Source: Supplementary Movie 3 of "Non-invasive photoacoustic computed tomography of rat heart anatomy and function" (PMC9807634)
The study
The authors image the hearts of living, anaesthetised rats through the intact chest with 3D photoacoustic tomography. Pulsed 1064-nm light is absorbed in the tissue and the resulting ultrasound is recorded by rotating arc arrays. They compare healthy, hypertensive and obese rats.

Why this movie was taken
It shows the inside of the heart on the coronal plane, apparently in a healthy Sprague Dawley rat. Grey level is photoacoustic signal, from haemoglobin in blood and myoglobin in heart muscle; no dye is used. Single panel, no labels, clock or scale bar. The matching figure uses maximum amplitude projections of slices and marks atria, ventricles, pulmonary artery and superior vena cava. A 10-s scan (50 pulses per second) was sorted by ECG into about 11 phases per heartbeat, about 20 ms apart, so the beat is assembled from many cycles. Voxels are 0.13 mm. Unsure: whether the frames repeat one slice or also step through depth, and the playback speed.

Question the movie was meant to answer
What can be seen of the heart's internal structure on the coronal plane, and does it change over the cardiac cycle?

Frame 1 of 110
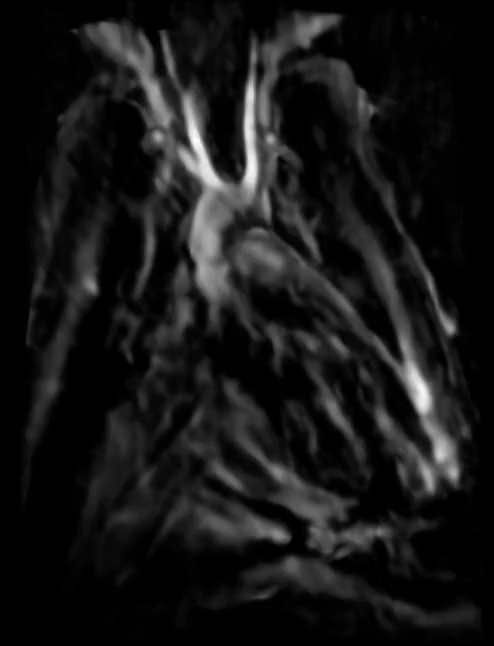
The rat's heart lies between two dark lungs, which hold little blood per volume and whose air blocks ultrasound, while haemoglobin and myoglobin make the vessels and muscle visible. Normally the sinus node triggers each beat: the atria top up the ventricles, which then contract, shortening and twisting as they eject blood into the pulmonary artery and aorta, and then relax and refill. Eleven phases about 20 ms apart imply a beat of roughly 220 ms, near 270 per minute, so the experiment asks whether wall and chamber motion can be resolved through an intact chest.

At the heart's base, a broad curved trunk receives or gives off two bright neck vessels. It is probably the aortic arch with its brachiocephalic and left carotid branches, because oxygenated haemoglobin absorbs more strongly at 1064 nm, although a caval vein could overlap here. The rounded profile tucked beneath it is probably the pulmonary artery. Below, the ventricles taper toward the apex as oblique bands, plausibly free walls, septum and papillary muscle, separated by darker spaces. Those spaces need not be bloodless, since limited detection bandwidth and falling light can dim uniform blood pools. Diaphragm and liver probably form the layers beneath. One frame cannot show whether the ventricles are filling or ejecting.

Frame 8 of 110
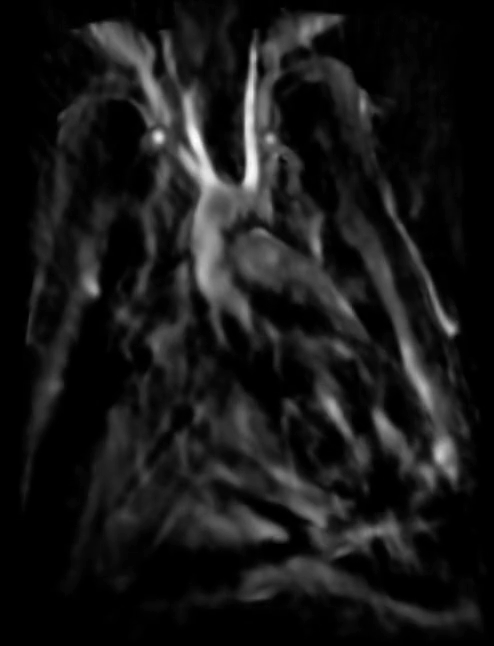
The ventricles are probably contracting. Their outer border draws inward from the chest wall, so the bright junction it made there in frame 1 has lost about half its brightness. Inside, the long thin bands become shorter, thicker and brighter, as expected when wall or papillary muscle shortens along its fibres and thickens because its volume is conserved. Squeezed blood or muscle turning into the plane could also brighten them.

The root of the great trunk reaches slightly further toward the apex while its neck branches stay put. In other hearts, ventricular shortening pulls the base and aortic root apexward, so this supports the aortic reading. The rounded profile beside it now continues into a broad taper along the ventricular border, so it probably includes right ventricular outflow tract as well as pulmonary artery.

The stationary neck vessels argue against whole-chest movement. A small round vessel beside them brightens by about half and a chest-wall vessel brightens slightly, which would suit an arterial pulse arriving as ejection begins, although beat-linked tugging is possible. The first three frames are identical and later even frames look like averages of their neighbours, so each pair of frames is probably one 20-ms phase and the change takes about 50 ms.

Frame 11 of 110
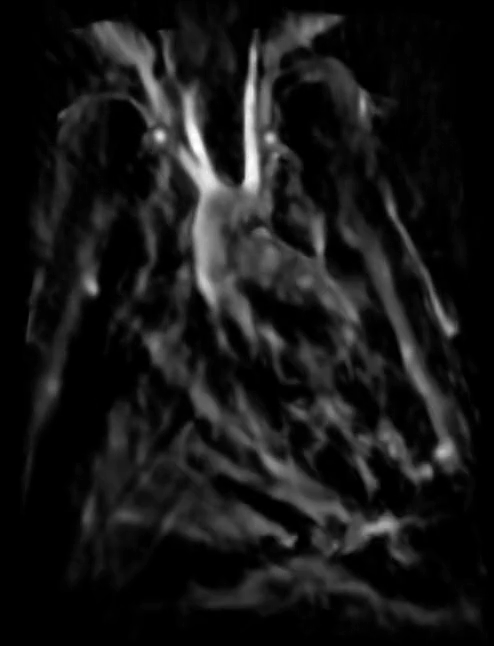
The ventricles are probably still contracting and ejecting. The great trunk's root moves further toward the apex, the probable free wall facing the diaphragm begins to draw inward from the liver, and what remains of the outer border's contact with the chest wall keeps fading.

The two compact bands inside dim and break into thinner strands, while the lower oblique band and a central strand lengthen toward the apex. Taken alone, fraying bands could mean relaxing muscle. But relaxation should also let the root recoil and the border return, and neither happens, so twist probably carries some fibres out of the plane and others into it. Brightness inside the wall is therefore a poor guide to whether the muscle is shortening.

The small round neck vessel peaks at frame 9 and then dims a little, as a passing pulse would. The neck branches hardly move, which still argues against whole-chest motion. The pulmonary artery and outflow profile becomes mottled; valve closure cannot be resolved. At about 10 ms per frame the interval lasts about 30 ms.

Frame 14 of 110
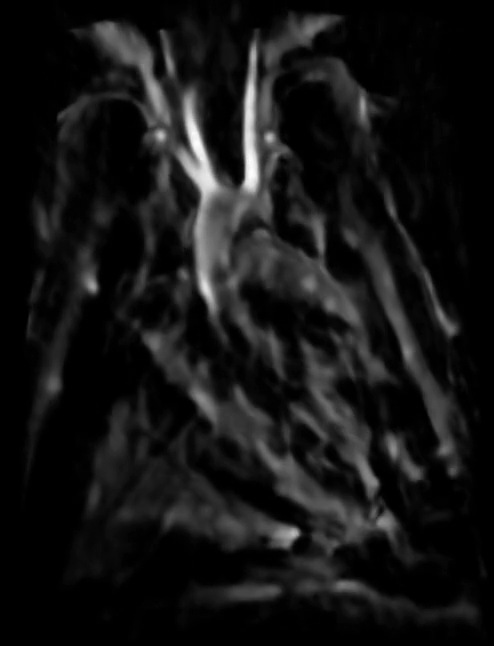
The ventricles are probably reaching the end of contraction, at their smallest and thickest. Beneath the outflow tract the separate strands join into a central band running to the apex, plausibly septum or papillary muscle. The lower band, probably a free wall, broadens and lies further from the liver, as a thickening wall drawn inward would. The outer border stays off the chest wall, and the great trunk's root has moved still further toward the apex. Refilling would reverse all of these, so it has probably not begun.

Most of the change comes between frames 11 and 13, and then the motion slows. That suits end-systole, when shortening has stopped and the walls have not yet sprung back. In the study's sagittal movie, assuming it shares the same phases, the front of the heart is likewise furthest from the chest wall here. Fibres turning into the plane may add to the apparent thickening.

The heart's neighbours follow: the bright knob at the chest wall's lower end fades, the probable liver margin brightens and the layer below it straightens, probably because the shrinking heart pulls on them. The interval lasts about 30 ms.

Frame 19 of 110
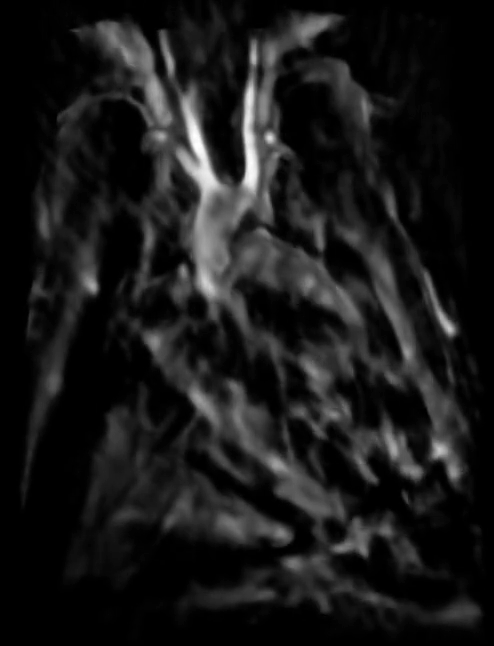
The ventricles are probably relaxing and starting to refill. The great trunk's root hardly moves at first, then recoils most of the way back toward the neck while its branches stay put. The trunk also broadens, and the probable free wall facing the diaphragm moves back toward the liver. As calcium is pumped back into the sarcoplasmic reticulum and cross-bridges detach, the base is released and the ventricles lengthen. In people, the stretched ascending aorta is thought to help pull the base back (PMC13315821).

Beneath the outflow tract, the continuous central band breaks into short clumps, and the free wall parts from the apical tissue, opening a dark gap. The clumps recall the compact bands of frame 8, but here the root is retreating rather than descending, so fibres untwisting out of the plane fit better than a second contraction.

The outer border has not yet regained the chest wall, although the knob at the chest wall's lower end brightens and the liver margin dims. The interval lasts about 50 ms. Pressure fall with the valves shut probably takes up part of it, but the valves cannot be seen.

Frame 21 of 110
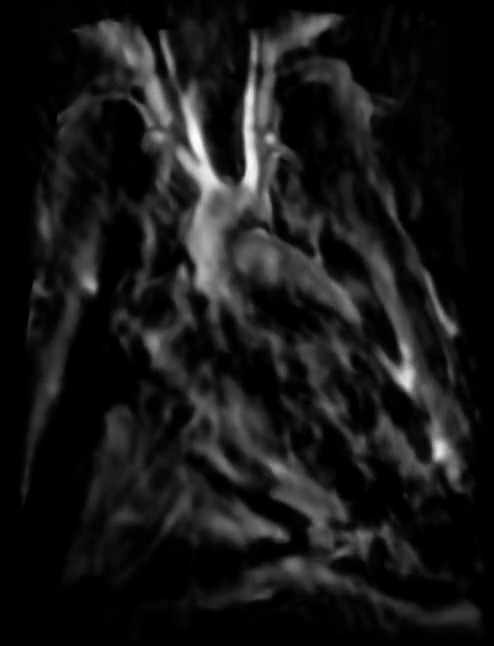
The ventricles are probably filling quickly and pushing back out against the chest wall. The ventricular border rejoins the chest wall as a bright fork, faint at first and then strong, which restores the junction seen at frame 1 and lost by frame 8. The clumps of muscle beneath the outflow tract dim and thin into fine oblique strands, as relaxed fibres would when stretched and untwisted, although turning through the plane would look similar.

The great trunk's root finishes most of its recoil toward the neck, and its lower end loses its sharp taper and broadens. The base is therefore moving away from the apex while the border moves outward, which is what a lengthening and widening ventricle should do.

The pulmonary artery and outflow profile becomes smoother, and the layer near the diaphragm merges into a continuous arch. The heart's neighbours probably settle back as it fills. The two frames span about 20 ms, a single step between phases, so the fork's faint first appearance is probably a blend of detached and attached borders.

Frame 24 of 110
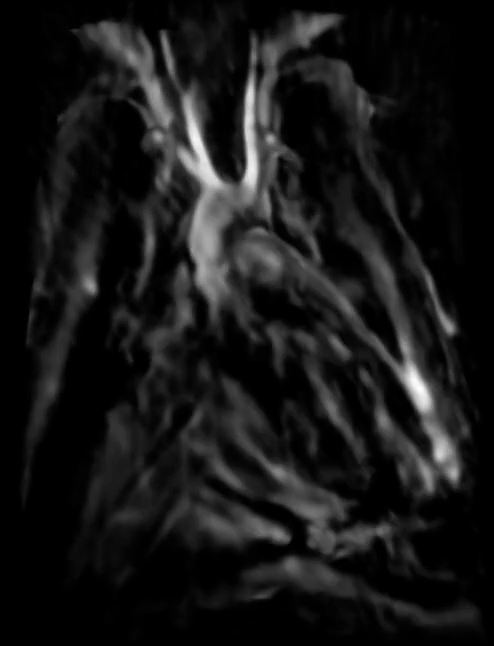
The ventricles are probably finishing their refill, with the walls stretched lengthwise and pressed against the chest wall. The broad taper beside the pulmonary artery narrows into a thin band that now runs unbroken to the chest-wall junction, which brightens and extends toward the apex. This is what a relaxing free wall would do, lengthening and thinning as blood enters. Inside, the irregular strands align into smooth base-to-apex bands, plausibly septum and papillary muscle, with clearer dark spaces between them.

The change is fastest in the first step and then slows to roughly half its pace, as expected when early filling gives way to late diastole. Atrial contraction could supply the last part, but the atria cannot be followed.

The heart has almost regained its frame 1 form, with the attached border, the long strands and the root drawn back toward the neck. One beat therefore probably fills about 22 frames, two for each of the eleven phases, or about 220 ms.

As a correction, much of the taper I read as outflow tract at frame 8 now looks more like ventricular free wall.

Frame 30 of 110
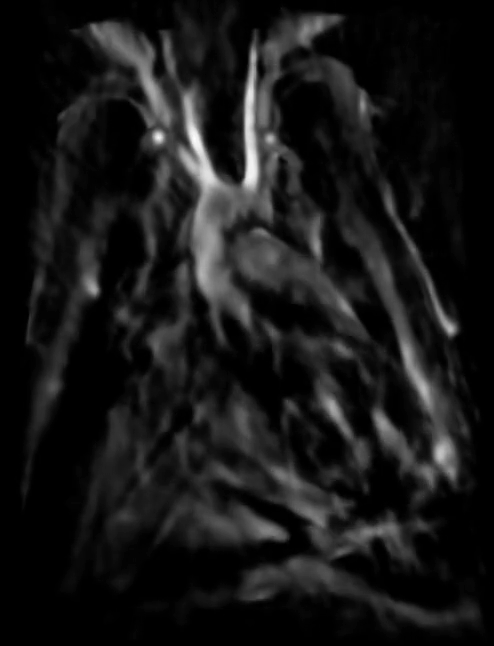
The ventricles are probably contracting again, drawing away from the chest wall. The strands inside them, plausibly papillary muscle or septum, first gather into short, thick, brighter bands. The outer band then loses its chest-wall junction and becomes a shorter, broader wedge, as expected when cross-bridge cycling shortens a wall lengthwise and thickens it. This supports reading much of that taper as ventricular free wall, though outflow tract could still contribute.

The great trunk's lower end starts to extend toward the apex while its neck branches hold position, which suggests that shortening pulls the heart's base down. In people the aorta is likewise nearly immobile from its brachiocephalic branch onward, while its root follows the base (PMC13315821).

Compact bands, lost junction and apexward root all recall frame 8, exactly 22 frames earlier, so a 22-frame beat gains support. The retreating root at frame 19 fits the same beat as recoil during relaxation.

The chest-wall vessel and small round neck vessel brighten as they did at frame 8. An arterial pulse or beat-linked tugging could repeat this.

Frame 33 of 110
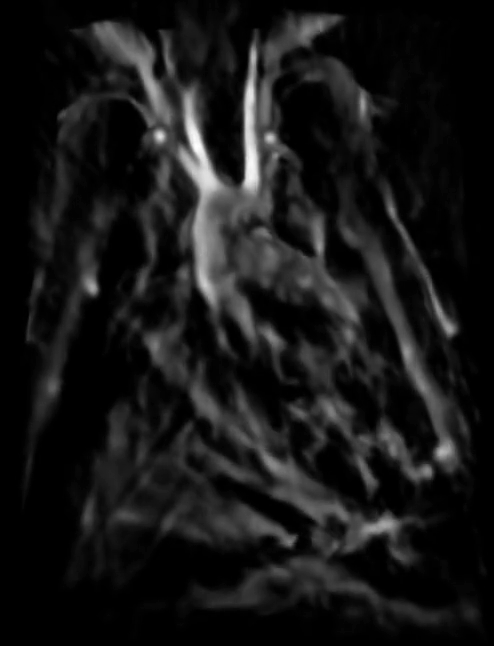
The ventricles are probably still contracting, in later ejection. Over these three frames the great trunk's root moves further toward the apex beneath nearly fixed neck branches, and the probable free wall facing the diaphragm moves inward, widening the dark gap between it and the liver. The outer border shifts toward the apex and stays off the chest wall. A relaxing heart should do the reverse.

The compact inner bands dim and fray into thin strands, while the free wall lengthens into a continuous oblique band toward the apex. Because the whole heart is still shortening, this fraying more likely reports twist carrying fibres through the plane than muscle letting go.

The outflow region becomes mottled and the small round neck vessel passes its peak brightness, as both did between frames 8 and 11, exactly 22 frames earlier. A match across heart and surroundings favours an ordered cycle over random drift. However, each phase pools many beats, so the repeat probably replays the same averaged beat and cannot show that separate beats agree. The interval lasts about 30 ms.

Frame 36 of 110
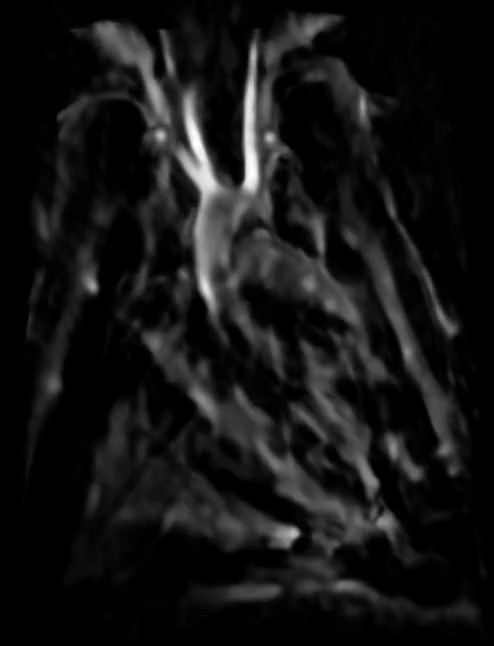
The ventricles are probably reaching end-systole, with the muscle at its shortest and thickest. The probable free wall facing the diaphragm broadens and stands well clear of the liver, the outer border remains off the chest wall, and the great trunk's tapered root has moved still further toward the apex. Beneath the outflow tract, broken clumps join into a continuous band toward the apex, plausibly septum or papillary muscle, perhaps because full twist brings its fibres into the plane.

Most change comes before frame 35 and then slows, as it should when shortening ends and before the walls spring back. In other hearts, pressure then falls with all valves shut before filling starts, but no valve can be seen here.

The brightening liver margin, the straighter layer below and the faded chest-wall knob repeat frame 14, exactly 22 frames earlier. The neighbours are therefore probably pulled each time the heart is smallest, which argues against a lasting change of depth. At two frames per phase, the interval lasts about 30 ms and ends about 110 ms after the filled state, half a beat.

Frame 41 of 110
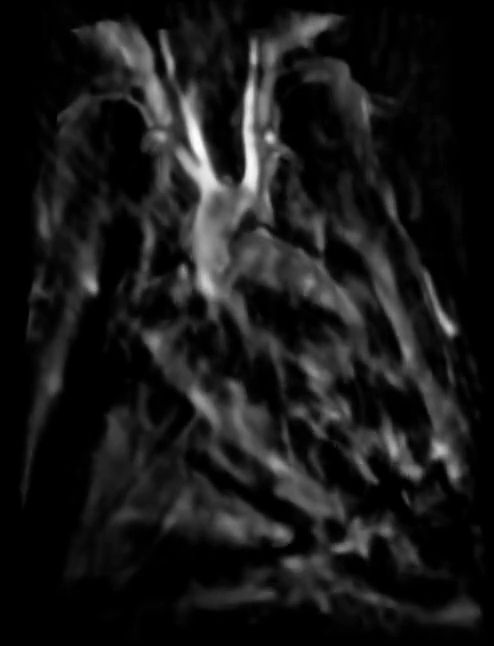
The ventricles are probably relaxing and beginning to refill. The heart is nearly still at first; then the great trunk's tapered lower end recedes toward the neck and its body broadens, as expected if the base recoils and the ventricles lengthen. The probable free wall facing the diaphragm moves back toward the liver.

That wall also separates from the apical tissue, opening a dark gap. In the last two frames the central band breaks into short clumps, as the outer muscle fragment and chest-wall knob brighten. Muscle untwisting out of the plane would break up this way, and the retreating root argues against renewed contraction.

The border has not yet rejoined the chest wall, so the base moves before the outer wall has clearly expanded. In other hearts untwisting starts while pressure is still falling, before the inflow valves open, but this movie cannot time the valves.

Clumps, gap, receding root and dimming liver margin all repeat frame 19, exactly 22 frames earlier, although this may be the same averaged beat replayed. At two frames per phase, this interval lasts about 50 ms.

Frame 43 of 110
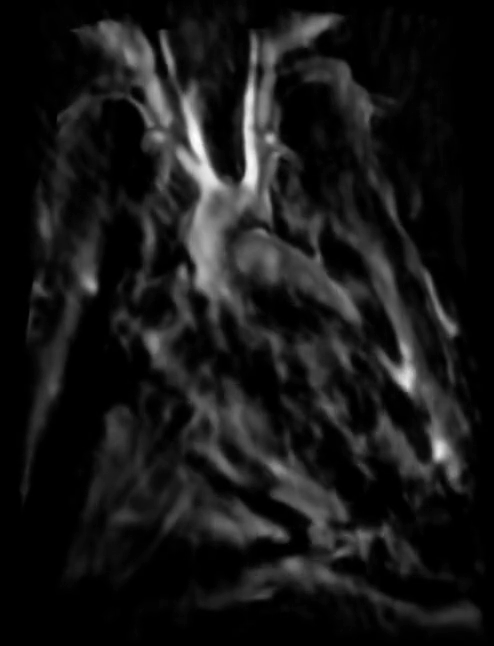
The ventricles are probably filling rapidly, as incoming blood pushes the outer wall back against the chest wall. The ventricular border rejoins there as a fork, faint one frame ago and now strong, while the broken clumps inside dim and draw out into fine oblique strands. Relaxed fibres being stretched and untwisted would do both. The fork's sudden brightness more likely marks the border meeting or turning into the plane beside the chest wall than a change in haemoglobin or myoglobin.

The great trunk's lower end broadens and loses its sharp taper while its neck branches hold still, and its root has nearly finished its recoil toward the neck. The base and outer wall are therefore moving apart from the apex and the centre together, as in a ventricle that lengthens and widens. Atrial contraction may follow or contribute, but neither atrium can be followed well enough to show it.

The outflow profile smooths and the diaphragm layer joins into an arch, all as at frame 21, exactly 22 frames earlier. The change takes about 20 ms, one step between phases, so the faint fork is probably a blend of the two.

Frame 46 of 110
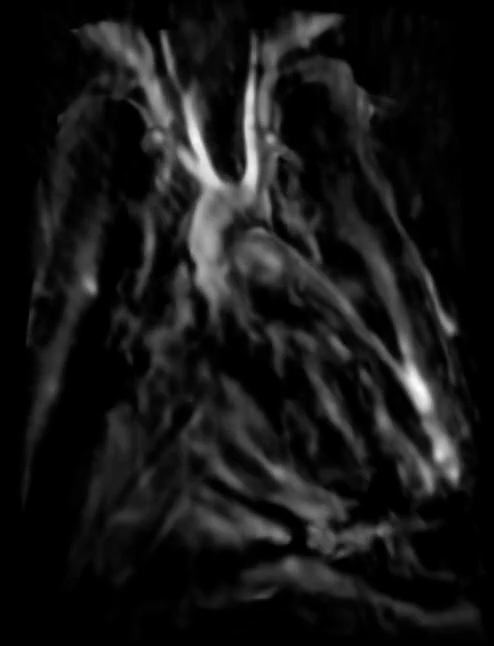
The ventricles are probably near the end of filling, with their relaxed walls stretched lengthwise and lying along the chest wall. The broad taper at the outer border thins into a narrow band that reaches the chest-wall junction unbroken, and the junction brightens and lengthens toward the apex. Muscle keeps its volume, so a free wall lengthened by incoming blood should thin, although turning edge-on to the plane could do the same. Inside, ragged strands straighten into smooth bands, plausibly papillary muscle and septum, separated by clearer dark spaces.

The upper part of the great trunk looks narrower while its neck branches hold still. An aorta recoiling as blood runs off in diastole would narrow, but the image, including the neck vessels, is also dimmer around frame 45, which would make the trunk look thinner.

All this repeats frame 24, 22 frames earlier. The motion slows to roughly half its earlier pace but does not stop, so at about 270 beats per minute there is little sign of a true diastolic pause. The frames cannot separate late passive filling from an atrial contribution.

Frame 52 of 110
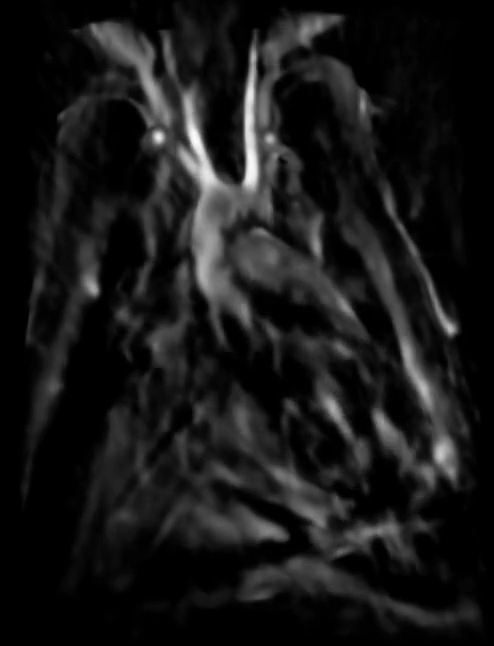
The ventricles are probably contracting, first reshaping and then drawing away from the chest wall. The inner bands, plausibly papillary muscle or septum, gather into short, bright clumps while the border is still attached. The border's junction then slides toward the apex and fades, leaving a shorter, broader wedge, as if the free wall peels off as it shortens and thickens. This order would fit pressure building before ejection shrinks the chamber, but valves cannot be seen and twist through the plane could mimic it.

The great trunk's lower end reaches toward the apex beneath fixed neck branches, probably as shortening muscle pulls down the base. The small round neck vessel brightens mainly after the clumps form, which suits an arterial pulse, though tugging remains possible.

All this repeats frame 30, 22 frames earlier, and would take about 60 ms.

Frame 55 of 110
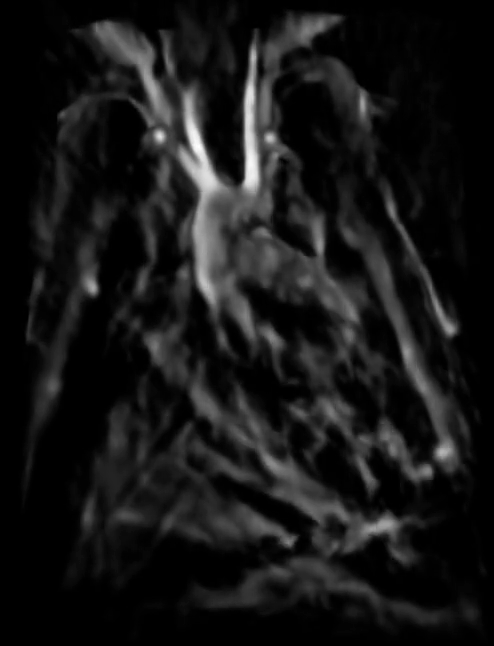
The ventricles are probably in later ejection, still shortening while twist rearranges the muscle in the plane. The great trunk's root moves further toward the apex beneath nearly fixed neck branches, the outer border shifts apexward off the chest wall, and the probable free wall facing the diaphragm draws inward from the liver. These are opposite to the recoil expected in relaxation.

The compact inner bands, plausibly papillary muscle or septum, change modestly at first, then dim and split into a mesh of thin strands, while the free wall extends as an oblique band toward the apex. If the bands were lengthening, the base should be released; since it is still descending, the mesh more probably shows fibres turning through the plane. In other hearts twist grows through ejection, which would fit.

The small round neck vessel peaks at frame 53 and then dims slightly, as a pulse passing through would, though tugging is possible. The outflow profile turns mottled, perhaps from uneven blood or overlapping wall.

All this repeats frame 33, 22 frames earlier, and lasts about 30 ms.

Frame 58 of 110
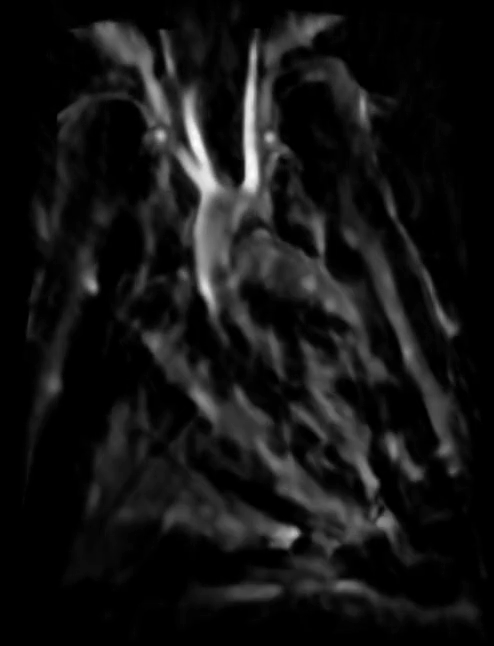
The ventricles are probably finishing contraction and coming to rest at end-systole. The thin mesh joins into a continuous oblique band, plausibly septum or papillary muscle, whose tip almost meets the apical tissue. The probable free wall facing the diaphragm becomes broad and solid and stands further from the liver. The outer taper lies apexward and off the chest wall, and the great trunk's narrowed root is near its furthest reach toward the apex. Shortened, thickened muscle would do all of this, though fibres turning into the plane could also join up strands.

Much of the change is over by frame 57, and frame 58 differs little. A heart between ejection and recoil should pause in this way, with stored twist and compressed titin ready to help the walls spring open once cross-bridges release.

The apical tissue loses its arm toward the chest wall and becomes a compact knot, so the apex is probably rotating or shifting, with the liver margin and diaphragm layer following.

All this repeats frame 36, 22 frames earlier, and lasts about 30 ms. Frame 58 looks like an average of its neighbours, so intermediate frames are probably blends.

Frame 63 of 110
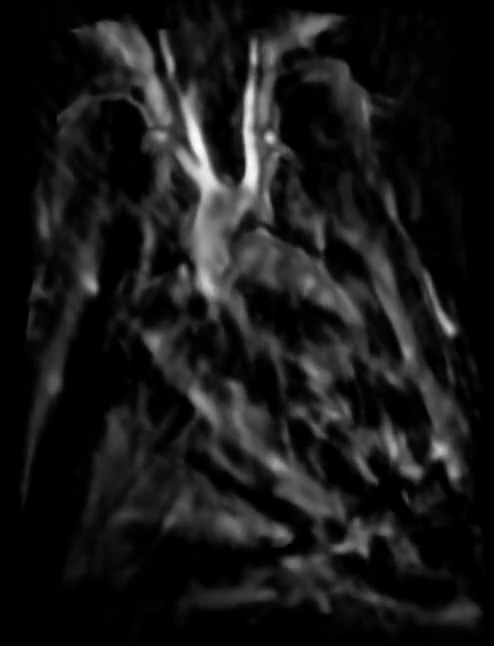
The ventricles are probably relaxing and beginning to fill, with the heart's base recoiling toward the neck. The great trunk's tapered lower end shortens and its body broadens beneath nearly fixed neck branches. This is the return stroke of the earlier apexward pull: as cross-bridges detach, the ventricles lengthen and the base moves away from the apex. The stretched ascending aorta could help draw it back.

The probable free wall facing the diaphragm moves back toward the liver and parts from the apical tissue. The central band, probably septum or papillary muscle, breaks into clumps by frame 63, as the chest-wall knob brightens. The clumps appear while the base is retreating, so untwisting through the plane explains them better than renewed shortening.

A headward shift of the whole heart could move root and wall together, but the outer muscle fragment stays roughly in place and the two sides of the heart spread apart, which argues against it. The border has yet to regain the chest wall, so most outward filling is still to come.

All this repeats frame 41, 22 frames earlier, and lasts about 50 ms.

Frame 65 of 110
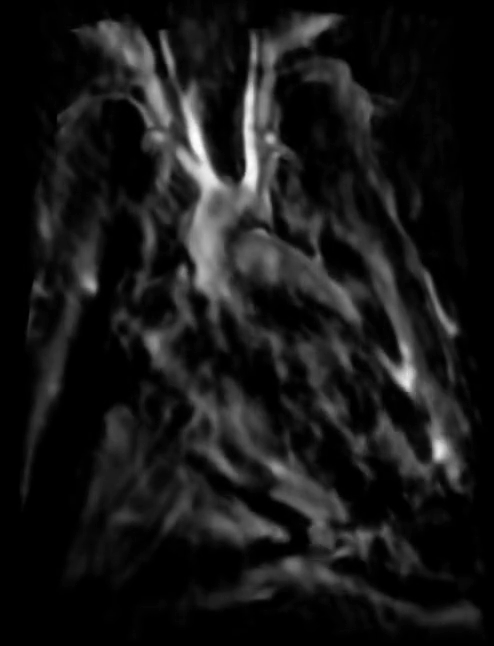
The ventricles are probably filling rapidly, with relaxed walls spreading back toward the chest wall. The clumped inner muscle dims into fine oblique strands, and the outer fragment becomes a broader, smoother wedge. The ventricular border rejoins the chest wall as a strong fork. The probable free wall facing the diaphragm also grows a short extension that nearly closes its gap with the apical tissue, as lengthening during filling would do, although muscle turning back into the plane would look similar.

The fork brightens in place rather than travelling outward. The middle frame looks like a blend of the two phases on either side, so a border that moved between them would appear to fade in, and its path cannot be followed.

The great trunk's root nearly completes its recoil toward the neck and its lowest part widens beneath fixed neck branches. The outflow profile smooths and the diaphragm layer forms an arch, all as at frame 43, 22 frames earlier. Base and outer wall thus move together within about 20 ms, the pace expected of early filling in a heart beating about 270 times a minute.

